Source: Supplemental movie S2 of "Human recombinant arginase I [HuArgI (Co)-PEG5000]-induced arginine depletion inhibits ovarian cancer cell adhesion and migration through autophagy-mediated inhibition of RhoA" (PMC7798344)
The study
The authors remove arginine from cultured human ovarian adenocarcinoma cells with a pegylated recombinant human arginase I (hArgI), an enzyme that breaks down arginine, and test what this does to cell migration and adhesion.

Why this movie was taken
It is part of the random-motility assay in SKOV3 cells and shows the original full fields from which the zoomed regions of Supplemental movie S1 were taken. Phase contrast, 20X objective, no fluorescent marker. Four fields side by side; the order given for S1, presumably the same here, is from left to right: untreated control, L-citrulline (a precursor of arginine), hArgI, hArgI + L-citrulline. The panels carry no labels. Doses in the study were 100 pM hArgI and 11.4 mM L-citrulline; cells were treated for 72 h before imaging. S1 is stated to run for 2 h with one frame per minute, which fits the 120 frames here. No clock or scale bar is visible.

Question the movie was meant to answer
Does arginase treatment, with or without L-citrulline, change how SKOV3 cells move at random?

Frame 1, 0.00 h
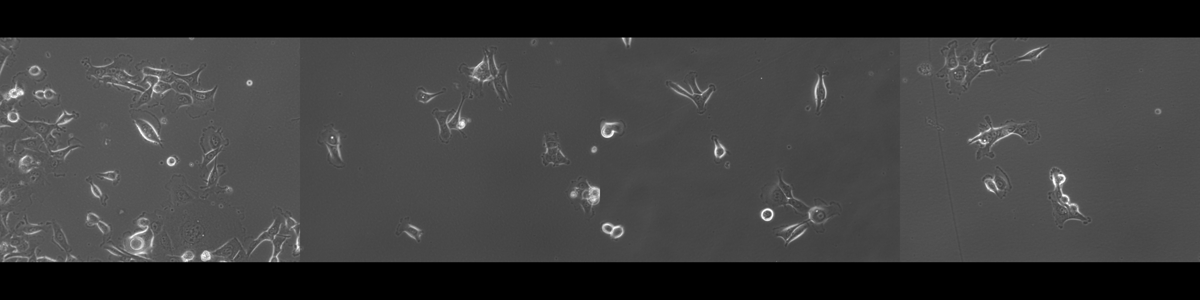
These SKOV3 cells are crawling epithelial cancer cells caught at one instant of their motility cycle. In migrating cells generally, Rac and Arp2/3 drive actin into a flat lamellipodium, integrin adhesions anchor it, and Rho-driven myosin contraction pulls up the rear. Arginine feeds protein synthesis, nitric oxide, polyamines and mTORC1 signalling. hArgI cuts it to ornithine and urea, while citrulline can rebuild it inside cells that have ASS1 and ASL. The experiment asks whether 72 h of depletion alters this cycle, and whether citrulline restores it.

The S1 close-ups reproduce one cell or cell pair from each of these fields in the same order, so the S1 order applies here. Control cells are the most numerous and partly clustered, while the other three fields are sparse. Depletion may have limited growth or survival, but the citrulline-only field is sparse too, so field choice or seeding could explain it. Every field mixes spread or spindle-shaped cells with rounded, phase-bright ones, which could be dividing, weakly attached or dying. In the hArgI field, spindle-shaped and rounded cells stand out, though some remain spread. With citrulline added, spread cells, many of them touching, hold broad thin lamellae with dark, probably ruffling margins and several competing protrusions, so they can still adhere and spread. Whether they move cannot be judged from one frame.

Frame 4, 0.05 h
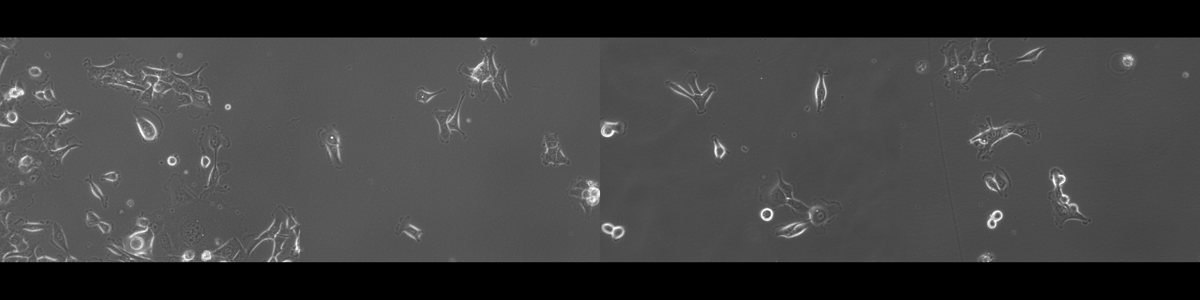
Attached SKOV3 cells reshape their edges in these three minutes while loose cells drift past. In the hArgI + citrulline field, the large spread group, at least two touching cells, stays in place, but its lower lamella goes from two smooth lobes to a more folded, divided margin, probably through local actin assembly and retraction. In the control, a spindle-shaped cell rounds one tapered end into a teardrop within the first minute, consistent with adhesion release and myosin-driven contraction. A forked end also draws in on a spindle-shaped cell in the hArgI field, so contraction still works there.

Granular and paired round cells cross much of the last field within minutes, far too fast for crawling, so fluid flow carries them. The granular ones may be dying; the pair could be recently divided or stuck together. A bright body beside a citrulline-field cell likewise drifts off and was never firmly attached, whereas the hArgI field's round cells stay put. Treatment effects on motility remain undecided.

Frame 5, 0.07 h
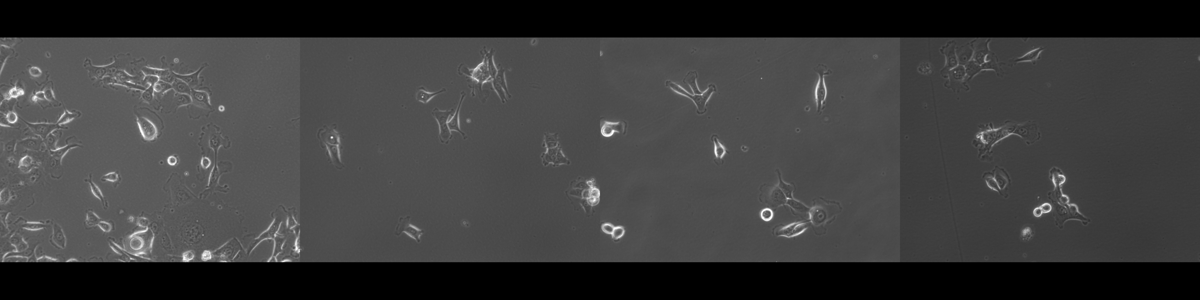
In the hArgI + citrulline field, the large spread group is pulling in one end. Its bright, narrow tip shortens and crumples toward the body within this minute, and a thin spike on its upper side also shortens. The speed fits adhesions letting go and stored actomyosin tension recoiling, although neither is labelled. Thin lamella stays beneath and beside the retracting tip, and the broad lamella on the neighbouring cell at the opposite end barely changes, so the contraction is local and the rest stays anchored. This could be a rear retracting or just one of several competing protrusions failing.

The two apposed cells below keep their shape and position. The round pair turns and drifts about four cell diameters, and the granular body moves the same way, which supports flow over crawling. Neither says anything about treatment-dependent motility.

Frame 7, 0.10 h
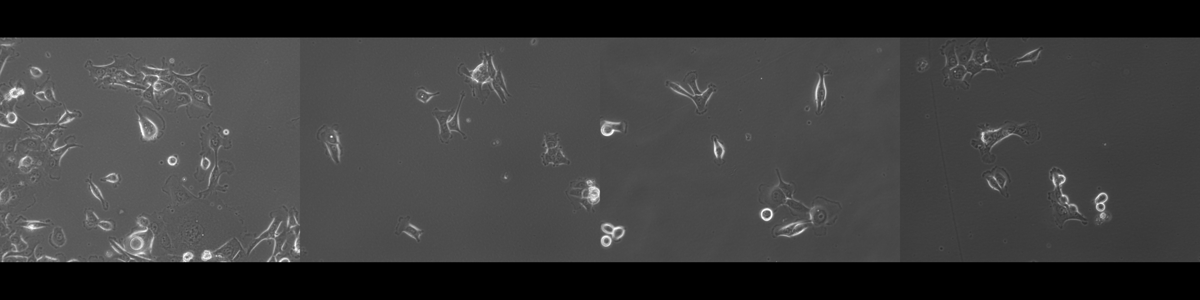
Attached SKOV3 cells hold their ground while unattached ones are carried past them, so this interval mostly separates adhesion from drift. In the presumed hArgI + citrulline field, the round pair swings around and passes the attached cluster in two minutes, and the granular body travels with it and ends up almost touching. The cluster's lamellae, tapered tip and bulging rounded bodies barely change, so those bulging cells are held by the substrate or their neighbours. The pair stays joined while it rotates, which implies real cell-cell adhesion or an unfinished division; one partner is now plainly elongated, but that alone does not decide between them.

In the hArgI field, a third round body appears beside the round pair within one minute. Both original cells keep their size, so a floating cell probably drifted in and lodged there rather than being born by division. The retraction noted earlier goes little further. None of this yet compares crawling between treatments.

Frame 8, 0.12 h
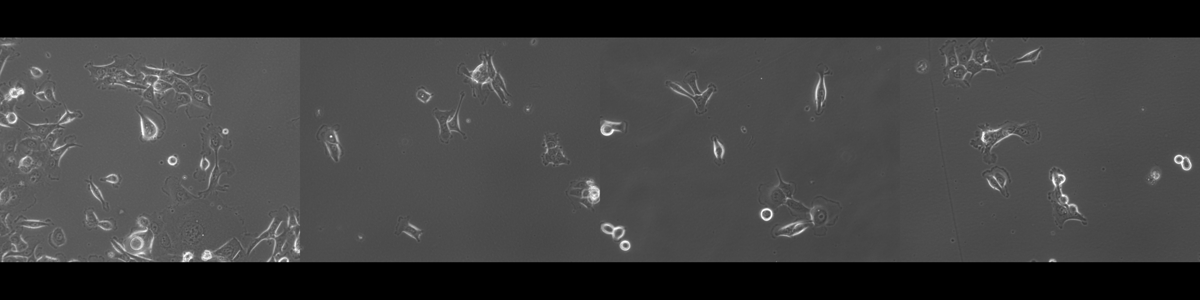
The weakly attached SKOV3 cells now show how little holds them. In the hArgI + citrulline field, the round pair is swept about eight cell diameters in one minute and pulls well ahead of the granular body, so those two were only passing close together and had not adhered. The pair itself, one cell round and one elongated, stays joined through this faster transport, so its cell-cell bond is firm. The granular body has an irregular core and small particles beside it, consistent with a dying, fragmenting cell, though no death marker is present.

In the hArgI field, the third round body shifts from one side of the round pair to the other, so it was not firmly lodged as I suggested; it is probably rolling along its neighbours, which further weakens division as its origin. Spread and spindle-shaped cells in all four fields barely move, so their adhesions withstand the flow, and crawling still cannot be compared.

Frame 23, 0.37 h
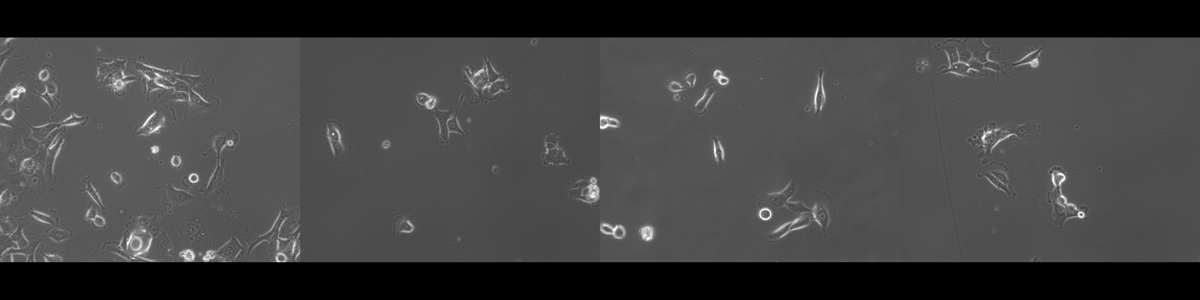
In the hArgI field, a three-cell cluster comes apart. Its cells share one junction until 0.29 h; by 0.34 h the upper cell has pulled free while the left cell still holds on by a thin tether, and by 0.37 h that too has released. Both freed cells shorten toward compact or teardrop shapes, whereas the third straightens into a bar with a lamella at each end. Contact loss followed by actomyosin recoil would explain this, so depleted cells probably still generate traction. A drifting pair touches the left cell during the separation, so a mechanical trigger is possible.

In the citrulline field, a solitary cell pulls its rear end in to a compact body between 0.32 and 0.37 h while keeping a broad lamella in front, and its body has shifted toward that lamella. This is the rear-release half of a crawling step; division is unlikely because the front stays spread.

In the control, the teardrop cell spreads again into an angular, then elongated shape, so its earlier rounding was reversible.

Drifting bodies lodge on the hArgI + citrulline field's lower cluster and spindle cell and stay there, suggesting capture. The hArgI field's third round body has left, so its contact was transient.

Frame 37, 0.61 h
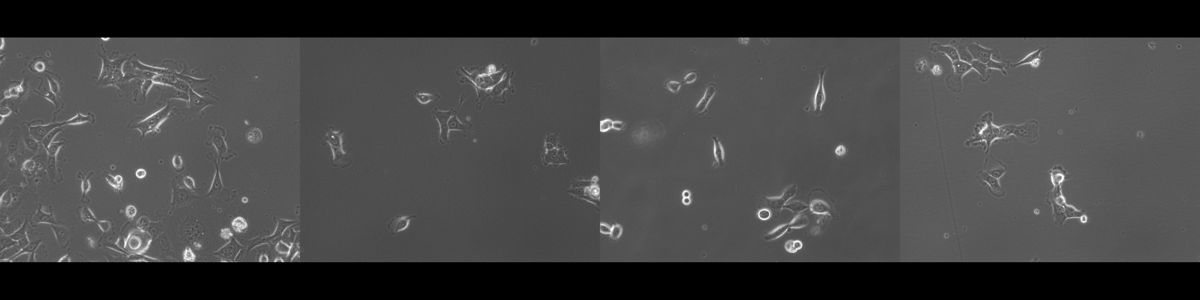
Attached SKOV3 cells are remodelling slowly while flowing bodies test how well they hold. In the hArgI + citrulline field, protrusions of two neighbouring groups meet. A narrow lamella of the star-shaped group above and the pointed lamella of the apposed pair below touch at their edges until about 0.54 h, then a gap opens by 0.56 h and the upper protrusion thins to a spike. In neural crest cells such contacts disassemble nearby adhesions and build the tension that separates the cells (PMC5988567); a similar response here is possible. A drifting body strikes the far tip of the pair at 0.45 h, but that tip holds for about three minutes before shortening, so the collision is a weak explanation. The upper cluster pushes out a new rounded lamella from about 0.47 h, a pace that fits actin-driven protrusion.

In the citrulline field, the upper cluster withdraws its long upper processes. A bright two-lobed body reaches it at 0.40 h, hangs at its edge, then settles onto it and is still there at 0.61 h, probably captured.

In the hArgI field, a spread cell rounds into a bright oval by 0.45 h and draws out a tapered process again by 0.61 h, so it reversibly lost grip rather than entering division. No treatment difference in crawling is evident yet.

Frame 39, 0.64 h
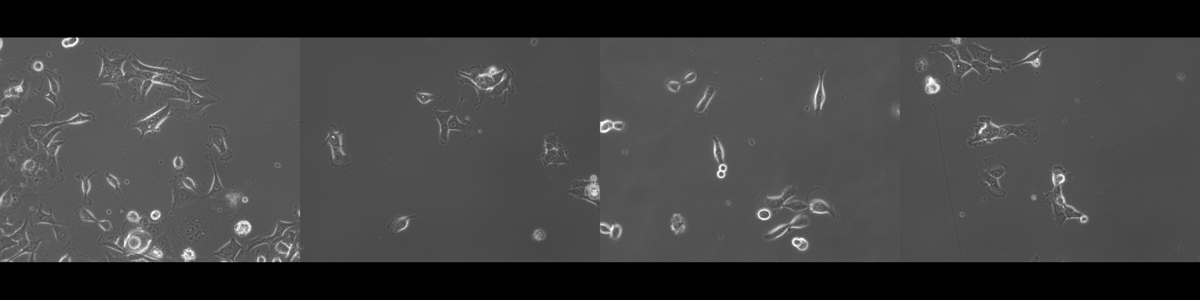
In the hArgI + citrulline field, the star-shaped SKOV3 group abruptly gives up one of its competing protrusions. Its tapered lower spike is fully extended at 0.61 h, collapses to a crumpled stub within a minute, and is nearly flush with the body by 0.64 h. Fast collapse followed by slower smoothing fits tip adhesions releasing and actomyosin tension recoiling. The ruffled upper and left processes persist, and the adjoining cell keeps its broad lamella, so adhesion is lost only locally. The spike is what remains of the protrusion that had touched the lamella of the cell below, and that lamella also begins to draw back after the collapse. Withdrawal on both sides fits contact inhibition of locomotion, although one encounter cannot separate it from a chance retraction.

In the hArgI field, the drifting round pair reaches the lower tip of a spindle-shaped cell by 0.64 h. The spindle cell has not clearly recoiled; whether it captures the pair is still open. In the control, a round body leaves the narrow cell it was resting on, so that contact was weak. These retractions and collisions still do not measure net crawling.

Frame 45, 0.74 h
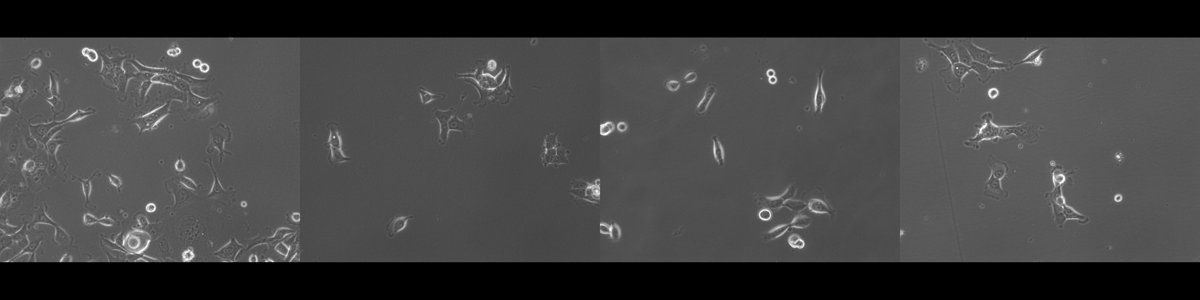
Attached SKOV3 cells keep their grip while most passing bodies fail to secure one. In the hArgI + citrulline field, a multicellular clump is swept over the upper cluster at 0.67 h and is gone a minute later, leaving its junctions intact. A round body on the lower cluster's tip breaks free by 0.72 h and drifts off, so the capture I suggested there was at least partly temporary. In the hArgI field, the round pair leaves the spindle-shaped cell's tip within two minutes, and that cell does not recoil, so contact alone does not trigger retraction. Elsewhere in this field, a thin-necked process joined to a round cell gives way at about 0.71 h to a separate round body at the site of its tip, which fits a cell losing its neighbour and contracting into a ball within a minute.

In the hArgI + citrulline field, the upper cluster slowly widens one ruffled lamella, probably by actin polymerisation. The star-shaped group narrows its broad upper process into a knobbed stalk, while its left process becomes a longer, club-tipped arm. It redistributes protrusions without moving its body, so shape remodelling is outpacing translocation.

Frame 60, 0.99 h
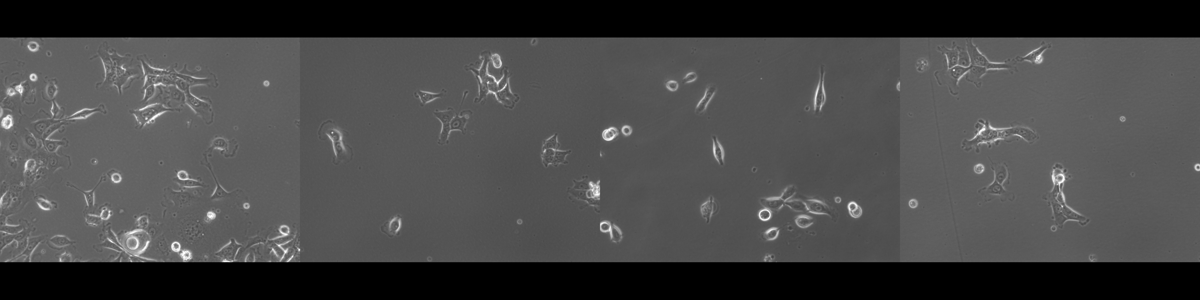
A citrulline-field SKOV3 cell is truly crawling. The solitary cell keeps a broad lamella at its front, trails a thin tail until about 0.74 h and has lost it by 0.82 h, and by 0.99 h its centre has moved about 0.6 of a cell length from where it began, always toward the lamella. Front protrusion with periodic rear release explains both the compact shapes and the advance.

Control cells meanwhile trade protrusions and contacts. A spindle-shaped cell rounds its upper end into an arch by 0.82 h, then settles as an oval, while its lower neighbour loses a long thin process by 0.99 h and narrows, fitting contraction and release of a tip adhesion. A cell in the group below extends a flat, straight-edged arm from about 0.87 h with its nucleus almost stationary. The upper control cluster opens a gap between its leftmost cells and the rest by 0.91 h, although thin lamellae might still bridge it.

In the hArgI field, two apposed spindle cells in the lower group part by about 0.9 h, and one shortens to a teardrop in place. Contact loss is therefore not peculiar to arginine depletion. The upper hArgI spindle cells hardly change, but so few cells cannot establish reduced motility.

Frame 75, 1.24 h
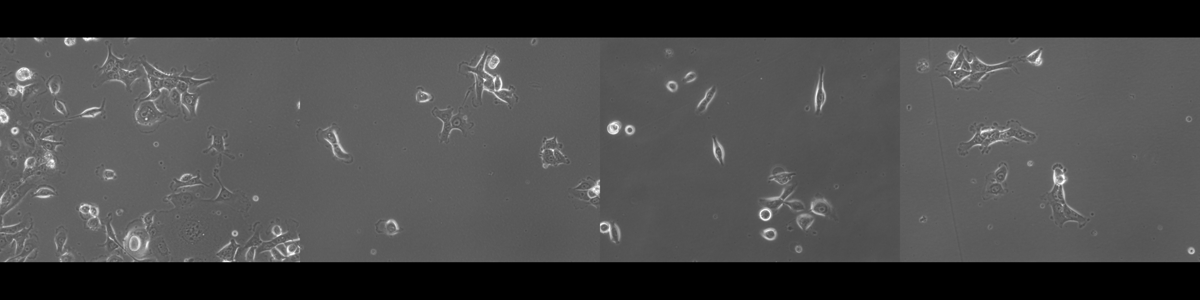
Control SKOV3 cells are rebuilding adhesion as well as losing it. A round, phase-bright cell keeps its place, puts out a thin lamella on one side by 1.11 h and becomes angular and flatter by 1.24 h, fitting integrin engagement and actin-driven spreading; it was probably viable. The Y-shaped cell beside it does the reverse: one long arm is gone by 1.09 h and its remaining tail by 1.21 h, each within about a minute, leaving a compact body, as expected when tip adhesions fail under actomyosin tension. A spindle-shaped cell farther toward the left-hand group narrows its fan-like leading end while its body creeps that way, drawing out a long tail, a sign of translocation. Nearby, a cell with a side lamella tightens into a smooth spindle by 1.16 h while still touching its oval partner.

In the citrulline field, a small wedge-shaped cell rounds up quickly between 1.08 and 1.11 h, consistent with contraction after adhesion release, while the solitary crawling cell keeps advancing behind its lamella.

In the hArgI field, a textured body is swept in by flow, lodges against the lower cluster by about 1.03 h and stays. At about 1.18 h the large cell of that cluster parts from its neighbour and broadens almost in place. Loss of grip thus occurs with and without arginase.

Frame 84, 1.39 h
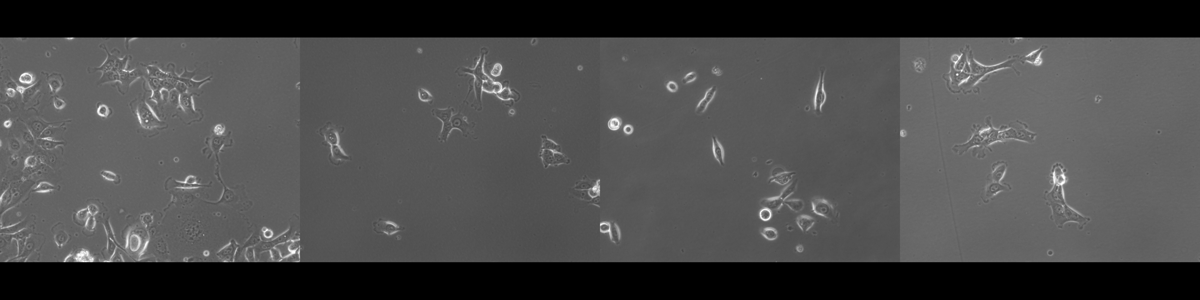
A control SKOV3 cell completes a crawling step. The spindle-shaped cell that had been drawing out a long tail loses it between 1.24 and 1.28 h and snaps into a compact, bright body, by now about one body length from where it started. That body then creeps about half its own length further from the old tail site, slowing by 1.38 h, with only small lamellar remnants at its edges. Quick rear release followed by slower forward settling fits adhesions failing under actomyosin tension, although recoil alone could account for the last part of the shift. Another control cell elongates from an angular shape with a side lamella into a spindle, while a small spindle rounds to a teardrop without losing its partner.

In the citrulline field, the solitary cell stretches again: its front lamella moves on while its rear end tapers into a new tail by 1.39 h, so the compact shape was a phase of crawling. The hourglass-shaped pair of apposed cells tightens at its waist and changes its end lamellae, but stays where it is.

The hArgI spindle cells again barely move, suggestive of low motility but too few to establish it.

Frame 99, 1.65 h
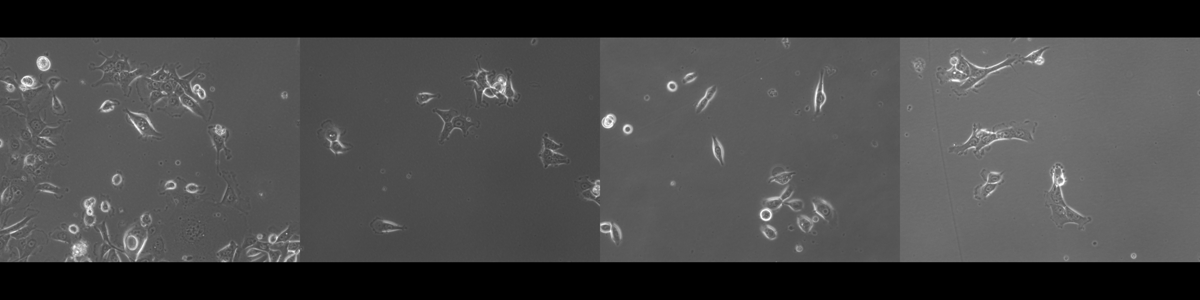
Control SKOV3 cells again gain and lose grip side by side. A compact round cell beside the left-hand group grows short projections by about 1.51 h and tapers into a small spindle by 1.65 h without moving far, consistent with new adhesions and actin-driven spreading. The teardrop cell lengthens away from its partner, fanning a thin lamella at its free end while a narrow contact persists, so its rounding too was reversible. Loss is faster: a bar-shaped cell and its apposed neighbour give way to two separate ovals within about two minutes of 1.48 h, probably by adhesion release and contractile recoil. Two bodies were already present, so division is unlikely. A cell in the left-hand group also draws in its outer arm after 1.56 h.

In the citrulline field, the upper cluster loses its long process and compacts. The solitary cell becomes strongly polarised: its broad lamella advances while its tail stays attached, so it lengthens by about a fifth and its nucleus moves only slowly. Protrusion is outrunning rear release. The isolated hArgI spindles again scarcely move, consistent with, but not proof of, reduced motility.

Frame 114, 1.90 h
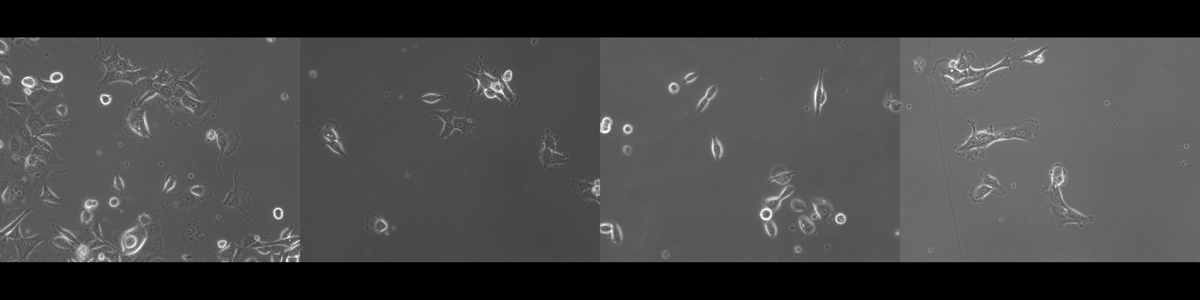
The crawling citrulline-field SKOV3 cell lets go of its rear. Its long tail is fully stretched at 1.82 h and gone a minute later; the body then compacts behind a lamella that stays broad, and its centre jumps forward by about a fifth of a cell length by 1.90 h. Tail adhesions failing under actomyosin tension would explain it. The compact shape is the end of a migration step, not a general loss of adhesion.

Control cells mostly regain attachment. An oval cell tapers and puts thin processes out at both ends by 1.78 h. Its neighbour, apparently one of the ovals that pulled apart earlier, lengthens into a fork-ended spindle over the same period. A third oval near the lower cells flattens into a spindle between 1.68 and 1.73 h. Actin-driven protrusion with new adhesions probably explains all three and shows that their compact state was reversible. A small cell between them slowly rounds up by 1.90 h. Drifting round cells touch this group at 1.78 h and are gone by 1.82 h, so brief contact is not adhesion.

The isolated hArgI spindle cells keep their positions, though one shortens and bows, so contractility persists. In the lower group one cell parts from its neighbours by 1.78 h. Low displacement fits reduced motility, but two hours of few cells cannot establish it or a citrulline rescue.

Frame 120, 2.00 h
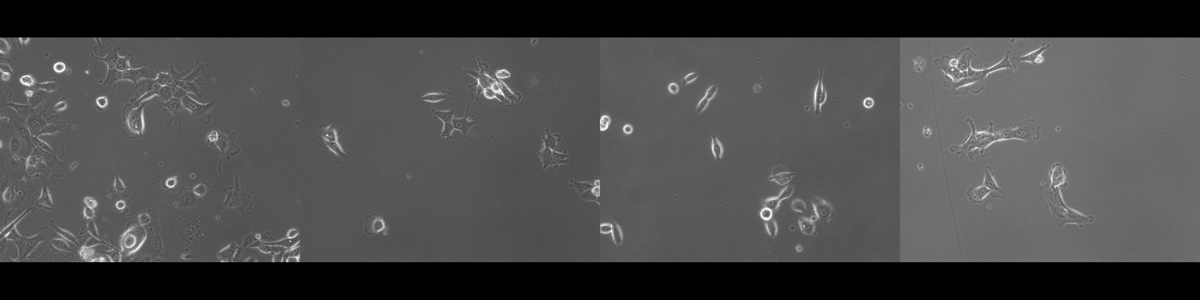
Loosely held SKOV3 cells swing, round up or drift in these last six minutes, while spread cells keep their footing. In the citrulline field, the bright compact body captured at the upper cluster's edge pivots from upright to crosswise from about 1.93 h without leaving, so a small contact probably anchors it. A long, straight strand joins this cluster to the one below throughout; it could be a retraction fibre or a thin membrane bridge, which phase contrast cannot distinguish. The solitary crawling cell keeps its broad front lamella and edges on about a tenth of its length.

In the control, one of the small spindle-shaped cells rounds up in place between 1.93 and 1.95 h, fitting rapid adhesion release and cortical contraction; mitotic entry is less likely at that speed. In the hArgI field, a round cell passes the lower group and drifts away, carried by flow, while the isolated spindles stay put. In the hArgI + citrulline field, the apposed pair holds wide lamellae on both cells.

Control and citrulline-only fields contain cells that crawl, whereas the tracked hArgI spindles do not, but the control's higher density and the few treated cells leave both reduced motility and citrulline rescue unproven.

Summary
SKOV3 cells move by extending lamellae, gripping the substrate and contracting against that grip. In two hours a few cells completed this cycle while most only reshaped. A solitary citrulline cell crawled persistently: it kept a broad front lamella, released its rear at 0.32-0.37, 0.74-0.82 and 1.83 h, and ended about 1.1 cell lengths from its start. A control spindle travelled about one body length before losing its tail at 1.24-1.28 h. Other control cells rounded and re-spread: a spindle became a teardrop by 0.12 h and had re-spread by 0.64 h, and ovals regained processes at 1.65-1.90 h.

In the hArgI field, contacts kept breaking (the trio at 0.29-0.37 h, lower-group cells near 0.9, 1.18 and 1.78 h), yet the cells hardly moved. With hArgI + citrulline, cells kept broad lamellae and one apposed pair turned about itself while protrusions failed elsewhere, as at 0.61-0.64 h. Losses of grip were often quick and re-spreading slower, consistent with adhesion release under actomyosin tension followed by actin-driven protrusion. Flow carried the loose cells.

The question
This movie answers the question only partly. The S1 close-ups confirm the panel order. Over 2 h the S1 hArgI spindle moved about a tenth of its length net, along a path of only about a quarter of a length. The S1 control cell wandered about 1.5 lengths (net about a third), the citrulline cell about 1.2 in a nearly straight line, and each cell of the hArgI + citrulline pair just over one length (net about a third). Five other isolated hArgI cells, the trio cells counted after they separated, also shifted by no more than about a tenth of a length. This fits reduced random motility with arginase and at least some motility with citrulline added. In glioblastoma cells, arginine starvation likewise gave elongated cells without wide lamellipodia and slowed random movement (PMC4282698). But the close-ups are one chosen cell or pair per treatment, and some spread groups in the citrulline and combination fields stayed as still as the hArgI cells. Single fields, a denser control and drifting bodies limit the comparison; nucleus tracking across replicate fields is needed.

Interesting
1. hArgI cells contract, part and sometimes re-extend, yet do not travel. The separated trio stays narrow, while a lower-group cell that rounds by 0.45 h has a tapered process again by 0.61 h. Depletion may impair sustained protrusion at one front more than contraction. Confidence is low to moderate. Test with live actin and paxillin reporters, traction force microscopy and timed arginine restoration.

2. The crawling citrulline cell's lamella advances steadily while its tail sticks and then snaps. Its lengthening to 1.82 h and sudden shortening suggest that rear release, not protrusion, sets the step. The sequence is well seen in one cell; its cause is unlabelled. Test with a RhoA biosensor, ROCK inhibition and adhesion markers.

3. In the hArgI + citrulline field, two lamellae touch until about 0.54 h, part by 0.56 h, and both then withdraw, with the spike collapsing at 0.62 h. This could be contact inhibition of locomotion, in which contact dismantles nearby adhesions (PMC5988567), or coincidence. Test by scoring many collisions across treatments, with cadherin or Src/FAK blocking.

